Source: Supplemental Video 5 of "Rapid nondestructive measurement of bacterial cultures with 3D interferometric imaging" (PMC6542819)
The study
The authors use white-light interferometry (WLI), a label-free optical method that maps surface height with nanometre vertical resolution, to image bacteria on agar plates over time.

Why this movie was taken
It is the wide-field series for Pseudomonas fluorescens (Gram-negative, ATCC 12525, no stain or reporter). A 2 µl drop of diluted LB culture was spotted on a commercial Trypticase soy agar plate, making a disc about 5 mm wide meant to fit in one view. The paper images 10⁻³ and 10⁻⁴ dilutions; the label does not say which this is. Single panel, seen from above; 2.5x objective with 0.55x field lens, field about 4.6 × 3.4 mm. False colour is surface height, not fluorescence: black and red are lowest, then yellow, green, blue and purple, up to 10 µm (bar at right). Images were computationally flattened to remove broad waviness of the agar; background texture can remain. The printed clock gives hours and runs from 1 to 11 hr. Scale bar 1 mm.

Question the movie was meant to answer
What can be seen of the plated bacteria across the whole spot over time, and how does the surface relief change, if at all?

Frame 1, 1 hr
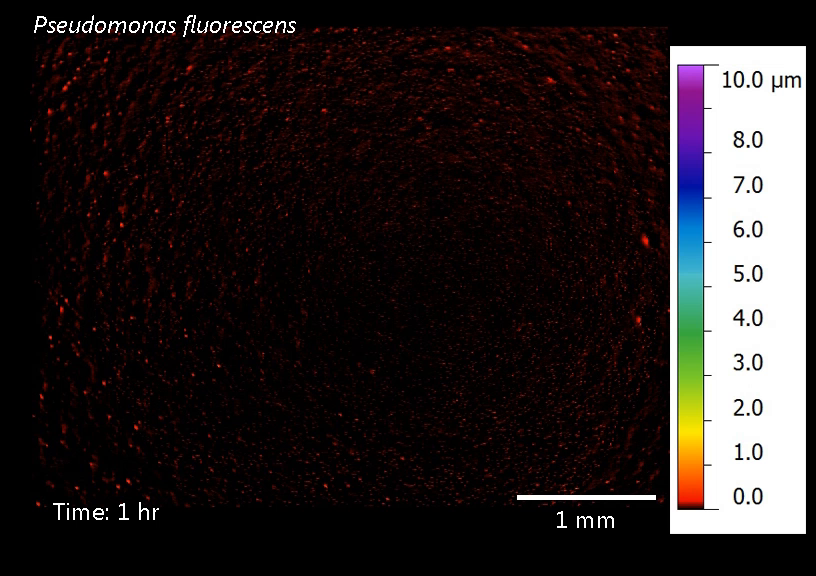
The system is a founding population of *Pseudomonas fluorescens*, flagellated rods roughly 0.5-1 µm thick and a few µm long, left on agar as the drop's liquid soaks in and evaporates. Each viable cell draws amino acids and peptides from the gel below and oxygen from the air above. On fresh medium, cells usually pass through a lag while they rebuild ribosomes and enzymes, then elongate and divide. In *E. coli* on hard agar, daughters first spread as a monolayer about 1 µm tall before crowding and friction push some upward (PMC6411370). Surface height therefore reports accumulated cell layers, and the movie asks when growth raises relief across the spot, and whether colonies stay separate or merge.

At 1 hr the population has built no resolvable multilayered colony: relief stays at the bottom of the scale, with fine specks mostly well below 0.5 µm. Many specks may nevertheless be single founders. In the authors' close-up movie of the same species, one cell at 1 hr stands about 0.3 µm high inside a shallow collar several µm wide, which could just show here as a faint point. A few thousand specks lie across the field, which is about what 2 µl of a 10⁻³ dilution should leave. Agar grain could look the same, and one frame cannot separate them. The stronger, arc-like texture toward the periphery may be residual agar waviness or drying marks.

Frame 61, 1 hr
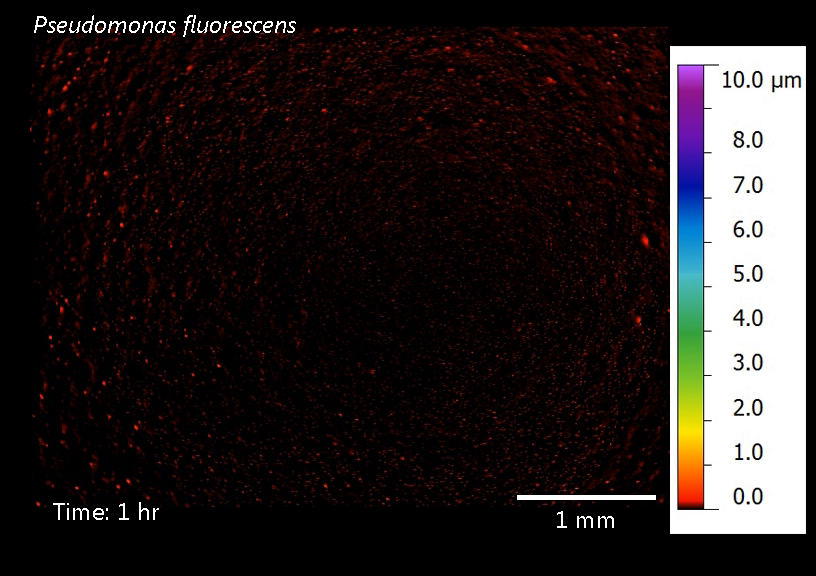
The *P. fluorescens* population shows no change here: the clock still reads 1 hr, and the same specks, including the two taller bumps near one edge, keep their positions and heights. The movie is probably holding a single hourly height map, so this stillness is not evidence that the cells are in lag, have stopped swimming or are failing to divide. Whether growth has begun remains open until the clock advances.

The unchanged map is still a useful baseline. Bumps that persist at the same height in later maps are probably agar grain or debris, whereas a dividing microcolony should widen and then rise as daughter cells stack. Even a few divisions could go unnoticed, because a handful of cells lying flat adds under 1 µm of relief over only a pixel or so at this magnification.

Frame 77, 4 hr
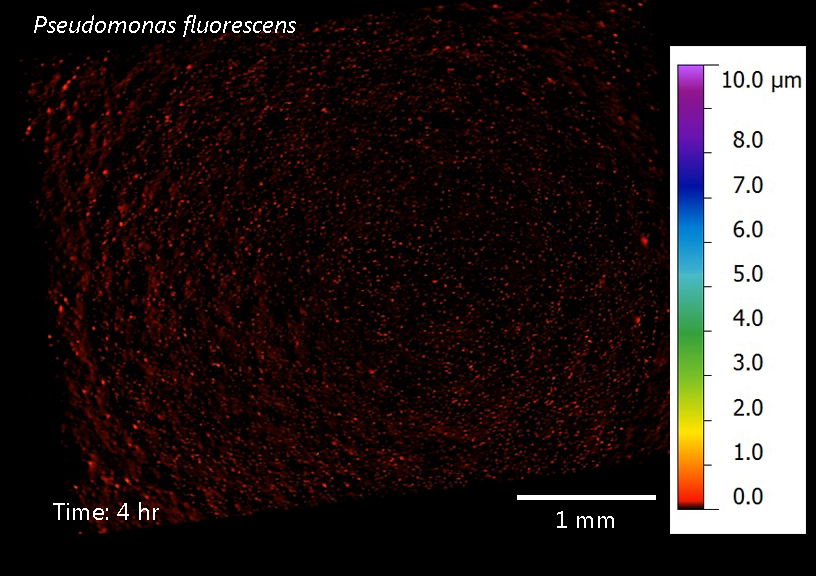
The *P. fluorescens* founders are probably already dividing where they landed, although they have built no tall colony by 4 hr. Most of the clearer specks lie exactly where specks lay at 1 hr, so few new ones have appeared; the existing ones have become sharper and taller. In the formerly quiet centre their relief has grown by roughly half, and the tallest now stand about 0.5-0.7 µm. Specks near the outer margins of the field have not risen, which argues against a general change of height scale.

This height fits one layer of a few rods lying flat. In the authors' close-up movie of the same species, a young cluster at 4 hr stands about 0.5-0.6 µm, still only a few µm long. Slow early growth after a lag would give this modest gain. Agar grain also keeps its place, however, and some specks may still be grain.

The diffuse patches on one side follow the existing arcs, suggesting gel drying or swelling, or different flattening of this map, which was also rotated to align it. The two tall bumps near one edge have not widened or risen, supporting agar or debris rather than microcolonies.

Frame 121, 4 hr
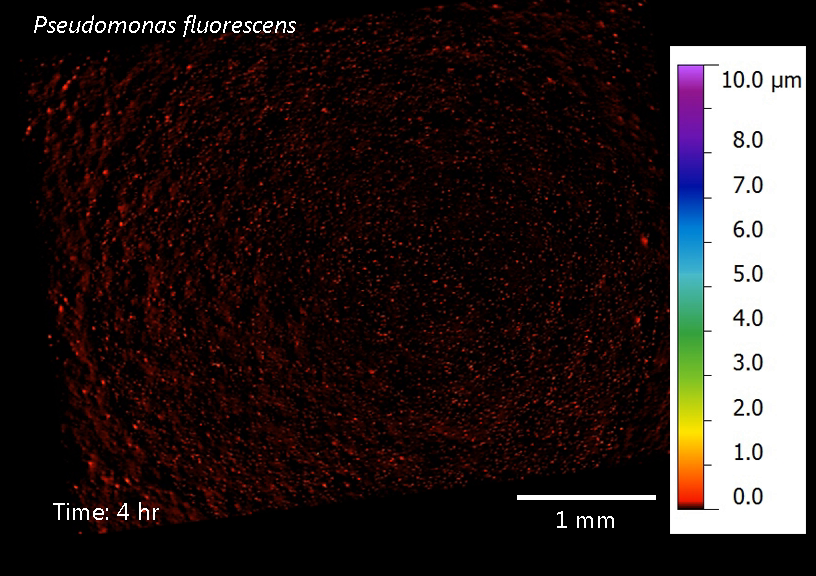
The *P. fluorescens* population shows no change here: the clock stays at 4 hr, and the specks and diffuse patches keep their places and heights, so this is again one held height map and says nothing about growth rate.

The map does show two kinds of relief. Discrete specks of similar size are scattered through the centre, while broader patches follow the peripheral arcs. The patches still look like gel texture. The specks behave more like microcolonies: they sit where the 1 hr specks sat and stand higher. Founders plated together and leaving lag at about the same time would probably give such clusters of similar size, each still one cell layer high. A starting culture at the 10⁻³ dilution could leave a few thousand founders, so their number fits too.

If this reading is right, the same specks should widen and rise in the next map, whereas agar grain should not.

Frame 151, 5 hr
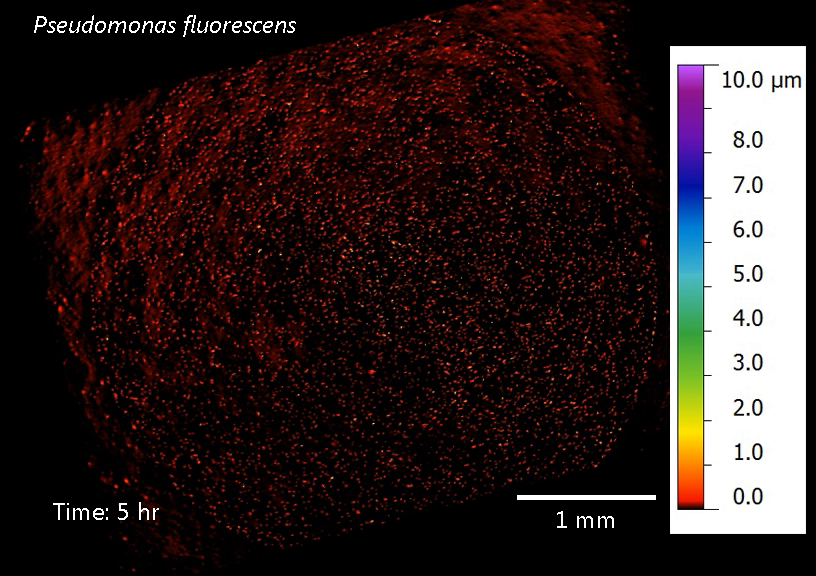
The *P. fluorescens* founders have grown into recognisable microcolonies across the inoculated disc. Most stand where specks already lay at 1 and 4 hr, but their relief has roughly doubled since 4 hr and the tallest reach about 1 µm. That is probably still one cell layer: in the authors' close-up movie of the same species, a flat-topped colony of many cells stands only about 1 µm high. This has happened at thousands of separate sites at once, as expected if most founders left lag at similar times. The differences in height probably reflect staggered lag or founding clumps.

The strongest evidence for growth is the boundary: discrete specks fill a rounded disc about 4 mm across and thin out abruptly beyond it, where only diffuse texture remains and specks have not risen. Agar grain would not stop at the drop's edge. A dotted line of specks along that edge suggests that evaporation carried cells to the contact line.

The broad patches are probably still gel or flattening texture. The larger bump near one edge has not grown, which supports debris.

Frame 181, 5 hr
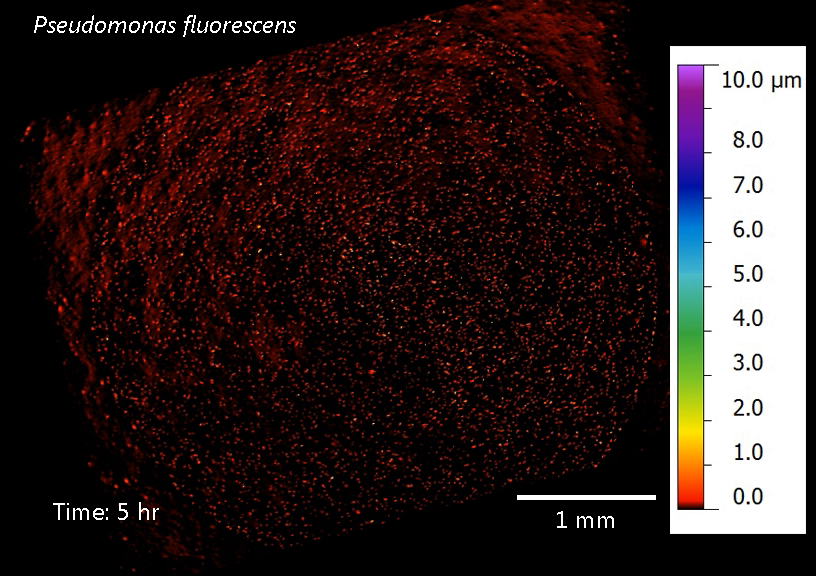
The *P. fluorescens* microcolonies show no change here: the clock stays at 5 hr, and the same specks keep their positions and heights. This is again one held height map, so it does not mean growth has paused.

The map does show how much room each founder has. With several thousand microcolonies in a disc about 4 mm across, mean spacing is about 60 µm, and many nearest neighbours are only about 40 µm apart. Most specks look 10-20 µm wide, but that is close to the resolution limit here, so real clusters are probably smaller. In the authors' close-up movie of the same species, a colony at about 5.5 hr is only some 5-8 µm across. Each speck therefore probably holds from a few to some tens of rods in one layer, or about three to five doublings from one cell, which is plausible on rich medium after a short lag.

The microcolonies are still mostly separate, with bare agar between them, so crowding is probably still within each cluster rather than between them. At this spacing, a few more doublings should bring neighbours into contact and into competition for the same nutrients.

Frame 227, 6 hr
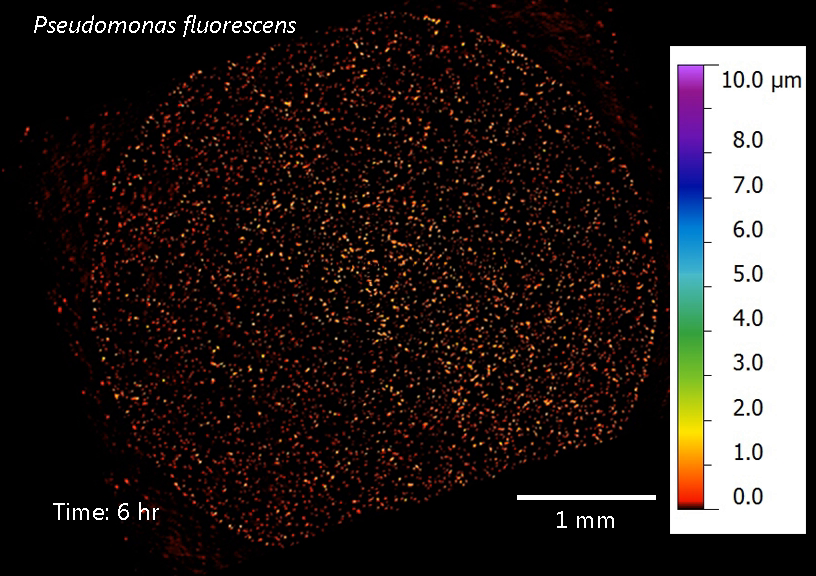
The *P. fluorescens* microcolonies are thickening across the whole disc. Most specks were well under 1 µm at 5 hr, but many now stand about 1 µm and the tallest about 1.5 µm. Because one filled layer of this species stands about 1 µm in the authors' close-up movie, most clusters are probably completing a first layer, and only the tallest are likely to have begun a second. As rods divide, rim cells probably still spread outward while a few crowded inner daughters, held by adhesion to the agar, are forced upward. A uniform baseline shift cannot explain the rise, because the diffuse background patches sank as the specks rose. This supports reading those patches as gel or flattening texture, as does the failure of specks outside the disc to grow.

Heights still differ between neighbours, probably from uneven lag or founder number. Microcolonies along the drop's edge are growing too, so the dotted contact line holds living cells. Most clusters remain separated by bare agar; a few elongated ones may be adjacent founders merging, though blur could join them.

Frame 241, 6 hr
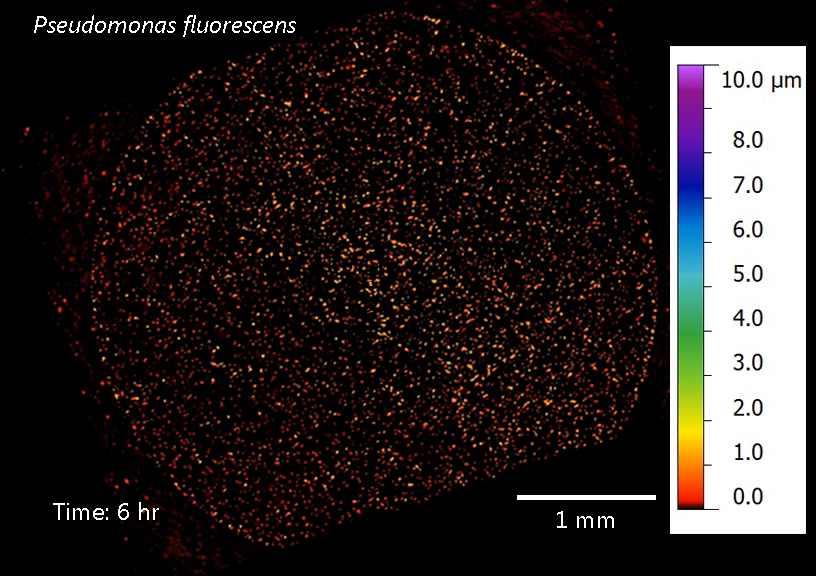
The *P. fluorescens* microcolonies show no change here: the clock stays at 6 hr and each cluster keeps its position and height, so this is again one held height map and does not mean growth has paused.

The map does show that height varies by region as well as between neighbours. Many of the tallest microcolonies, about 1-1.5 µm, lie in a band from the disc's centre toward one side, while those on the opposite side are mostly lower. Nutrient shortage is an unlikely cause, because clusters this small have probably used little of the medium beneath them. Slightly earlier growth where the drop dried differently is possible, but leftover tilt from flattening could also shift whole regions by a few tenths of a micrometre. If the difference is biological, the same region should stay ahead in the next map; if it is flattening, the pattern may move or vanish.

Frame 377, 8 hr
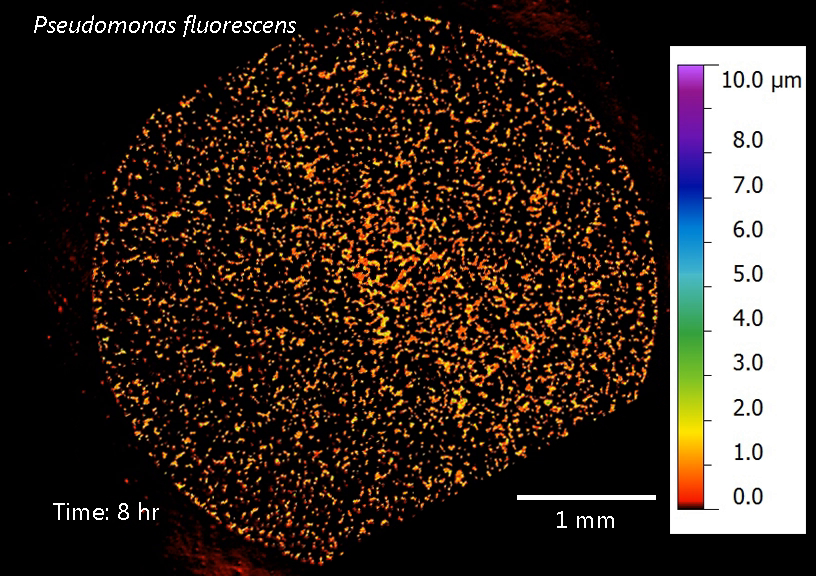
The *P. fluorescens* microcolonies are spreading into one another and joining into a patchy network. Joining was already under way in the 7 hr map, where many specks had lengthened into short pairs and chains, and by 8 hr neighbours form branched strands, especially from the disc's centre toward one side. Colonies covered roughly a tenth of the crowded centre at 6 hr, about a quarter at 7 hr and about two fifths at 8 hr. Height rose far less, to about 1-1.5 µm, with a few merged spots near 2 µm or slightly more, so most of the new biomass is going sideways. Rim cells probably push outward over fresh agar while crowded interior cells add layers more slowly.

The regional height difference at 6 hr has mostly evened out, so it was probably partly flattening or later starters catching up. What persists is denser merging in that band, where founders lie roughly a third closer-packed than on the opposite side.

The disc's outer boundary has hardly advanced and its edge colonies have thickened in place, so the movie shows no swarming. Relief outside has not grown, supporting agar or debris.

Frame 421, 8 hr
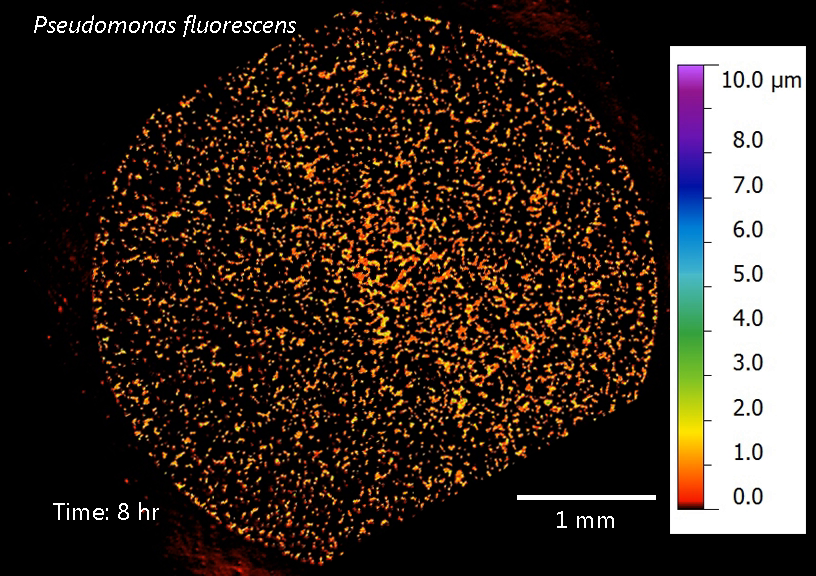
The *P. fluorescens* microcolonies show no change here: the clock stays at 8 hr, and every cluster and strand keeps its shape and height. This is again one held height map, so it does not mean growth has paused.

The map does show that joining has not yet made the clusters much taller. Many merged strands near the centre stand at about 1 µm, no higher than many small, separate colonies nearby, although a few reach about 2 µm. Bare agar still lies beside most strands, so rim cells probably still have room to push sideways, and pressure where colonies meet may be relieved that way. Alternatively, flattening may have removed some height from the broader patches, making them look lower than they are.

If free space is what keeps the layers thin, the next map should show gaps closing first, with height rising faster where no bare agar remains.

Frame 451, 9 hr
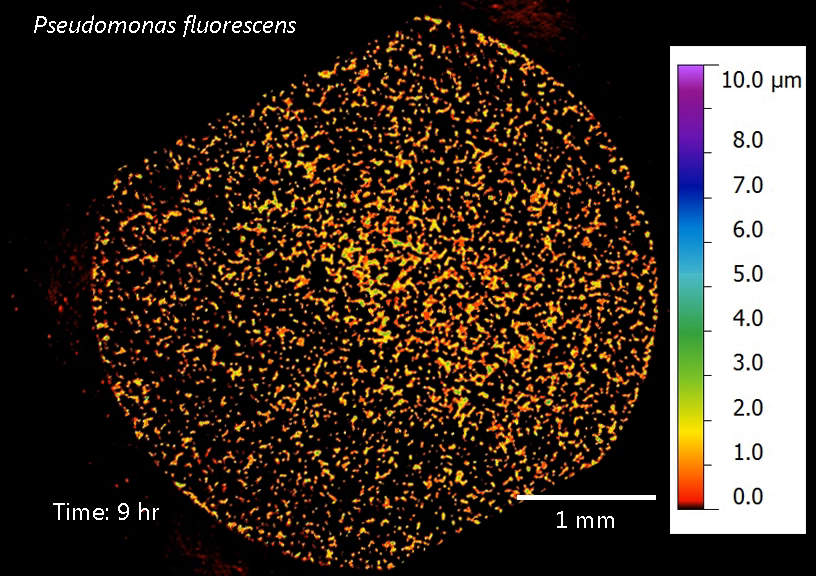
The *P. fluorescens* colonies are now building upward as well as joining, mainly where they have merged. Tops within the strands stood at about 1-1.5 µm at 8 hr; many now reach 1.5-2 µm, and scattered spots approach 3 µm, probably two to three cell layers. Strands have also thickened and linked further, so cells are still dividing, presumably fed by nutrients diffusing up through the agar.

Small, separate colonies with bare agar around them hardly rose and mostly still stand at about 1.2 µm, although many widened slightly. This fits the idea that free space lets daughters spread sideways, while crowding inside strands, with adhesion and friction against the agar, forces some upward. Blur lowers narrow peaks more than broad ones, so part of the difference could be optical. Some broad merged patches remain near 1 µm, which could be real or a flattening effect.

The curved rim has thickened without advancing, so there is still no sign of swarming. The straight edges of the disc are probably limits of the rotated field: colonies newly visible beyond one of them were likely already there, while others have been cut off opposite.

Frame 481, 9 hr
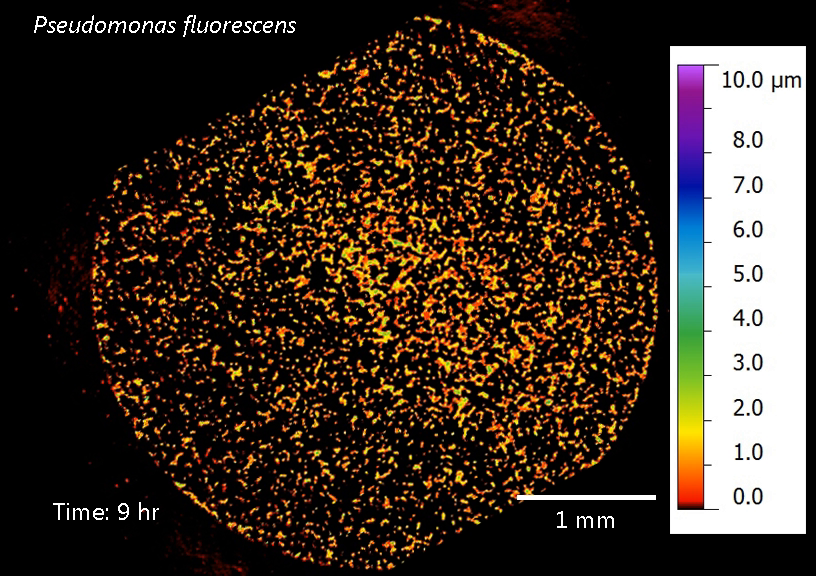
The *P. fluorescens* colonies show no change here: the clock stays at 9 hr and every colony and strand keeps its shape and height. This is again one held height map, so it does not mean division has paused.

The map does allow a comparison between crowded and sparse neighbourhoods. Where founders settled more densely, near the centre and toward one side, colonies have linked into strands whose tops mostly stand near 1.5 µm. In the sparser region toward the curved rim more colonies remain separate, and small isolated ones mostly stand near 1.2 µm, with about one in five above 1.5 µm. Crowded cells are therefore not visibly short of nutrients or oxygen, and merging colonies probably squeeze some cells upward where they meet. Blur at this magnification may exaggerate the gap by lowering narrow peaks. Founder density differs by only about a third between regions, so closer landing probably explains only part of the network; slightly earlier growth there could add to it.

If nutrients start to run short, the crowded region should slow first and the isolated colonies should overtake it in height.

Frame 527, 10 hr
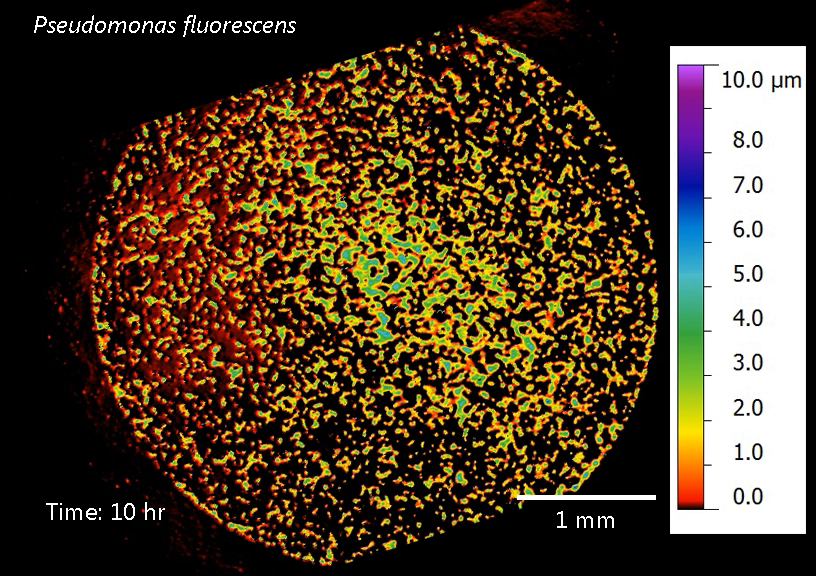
The *P. fluorescens* colonies are fusing into broad, multilayered patches. Most tops within strands stood near 1.5 µm at 9 hr; many now reach 2-3.5 µm, and the largest central patches reach about 4-5.5 µm, probably several cell layers. Colonies have also widened until the strands link across the disc: one connected network now holds nearly half of the colony area, where the largest strand held only about an eighth at 9 hr.

The crowded centre has pulled further ahead of the isolated colonies, which mostly stand near 1.5 µm, so nutrient or oxygen shortage is not visibly holding it back. Where neighbours meet, rods lose room to move sideways, so division probably drives more of them upward.

Height and area rising together imply that volume roughly doubled in an hour. That suggests fast division, perhaps with extracellular polymer and water adding bulk, though flattening may exaggerate it. The low haze that has appeared between colonies on one side is probably a baseline change, because it is smooth, arose within an hour and only weakly reaches past the rim; a thin cell film cannot be excluded. The curved rim thickened without clearly advancing, so swarming is still not evident.

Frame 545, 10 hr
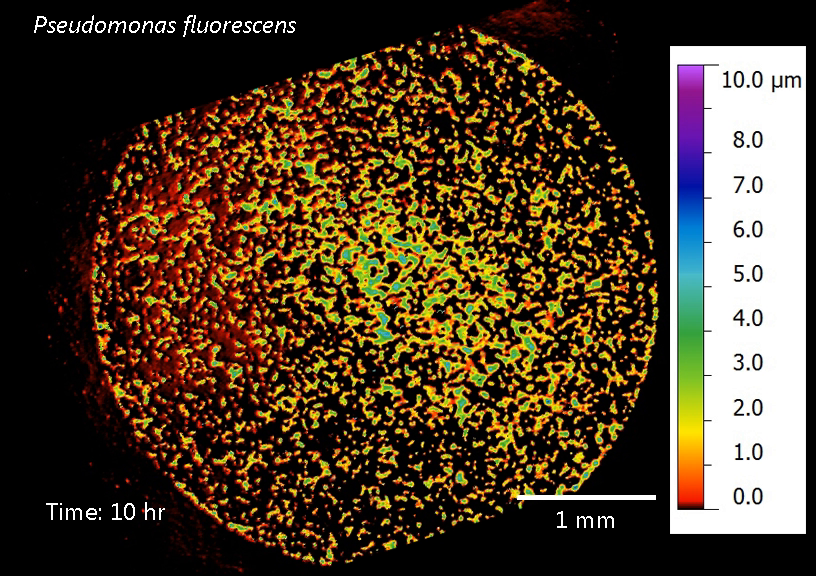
The *P. fluorescens* colonies show no change here: the clock stays at 10 hr and every patch keeps its outline and height, so this is again one held height map and does not mean growth has paused.

The map does show that height goes with the size of the merged patch, wherever it lies. Broad patches in the centre reach about 4-5.5 µm, and fused colonies along parts of the curved rim reach about 2.5-3.5 µm, although they border bare agar, while small separate colonies mostly stay near 1.5 µm. Cells inside a wide patch are farthest from a free edge, so sideways push probably builds up there and drives layering. Part of this trend may be optical, because blur at this magnification blunts narrow peaks; my 10 hr volume estimate could be inflated for the same reason.

Black gaps still enclosed by central patches suggest agar not yet covered. If lateral spreading continues, these should fill next.

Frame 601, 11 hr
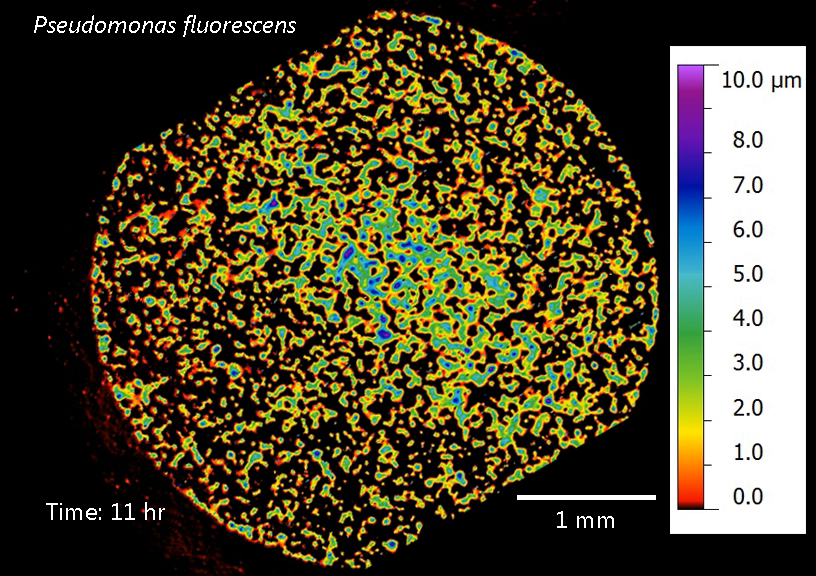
The *P. fluorescens* colonies are now growing mainly upward. Central patches that stood at about 4-5 µm now lie mostly at 4-6 µm with peaks near 7-9 µm, perhaps eight to ten cell layers. Fused patches elsewhere have mostly reached 3-5 µm, while small isolated colonies lag at about 2-3 µm. In the centre, average thickness of the colonies rose by about half while their covered area rose by only about an eighth. Enclosed gaps have narrowed, but many persist, so lateral filling lags behind thickening. Adhesion and neighbours probably confine daughters sideways while division continues.

The tallest peaks are spots within patches that were already high at 10 hr, probably earlier or larger founding clusters. A few compact colonies also reach about 6-7 µm, so patch size is not the only control on height.

The centre still leads, with no visible sign of shortage. In *P. aeruginosa* colonies oxygen reaches about 100 µm deep (PMC9123002), so these much thinner layers are probably still aerated. The haze between colonies on one side has weakened markedly, which supports background rather than a cell film. The curved rim has thickened without clear advance, so there is still no visible swarming.

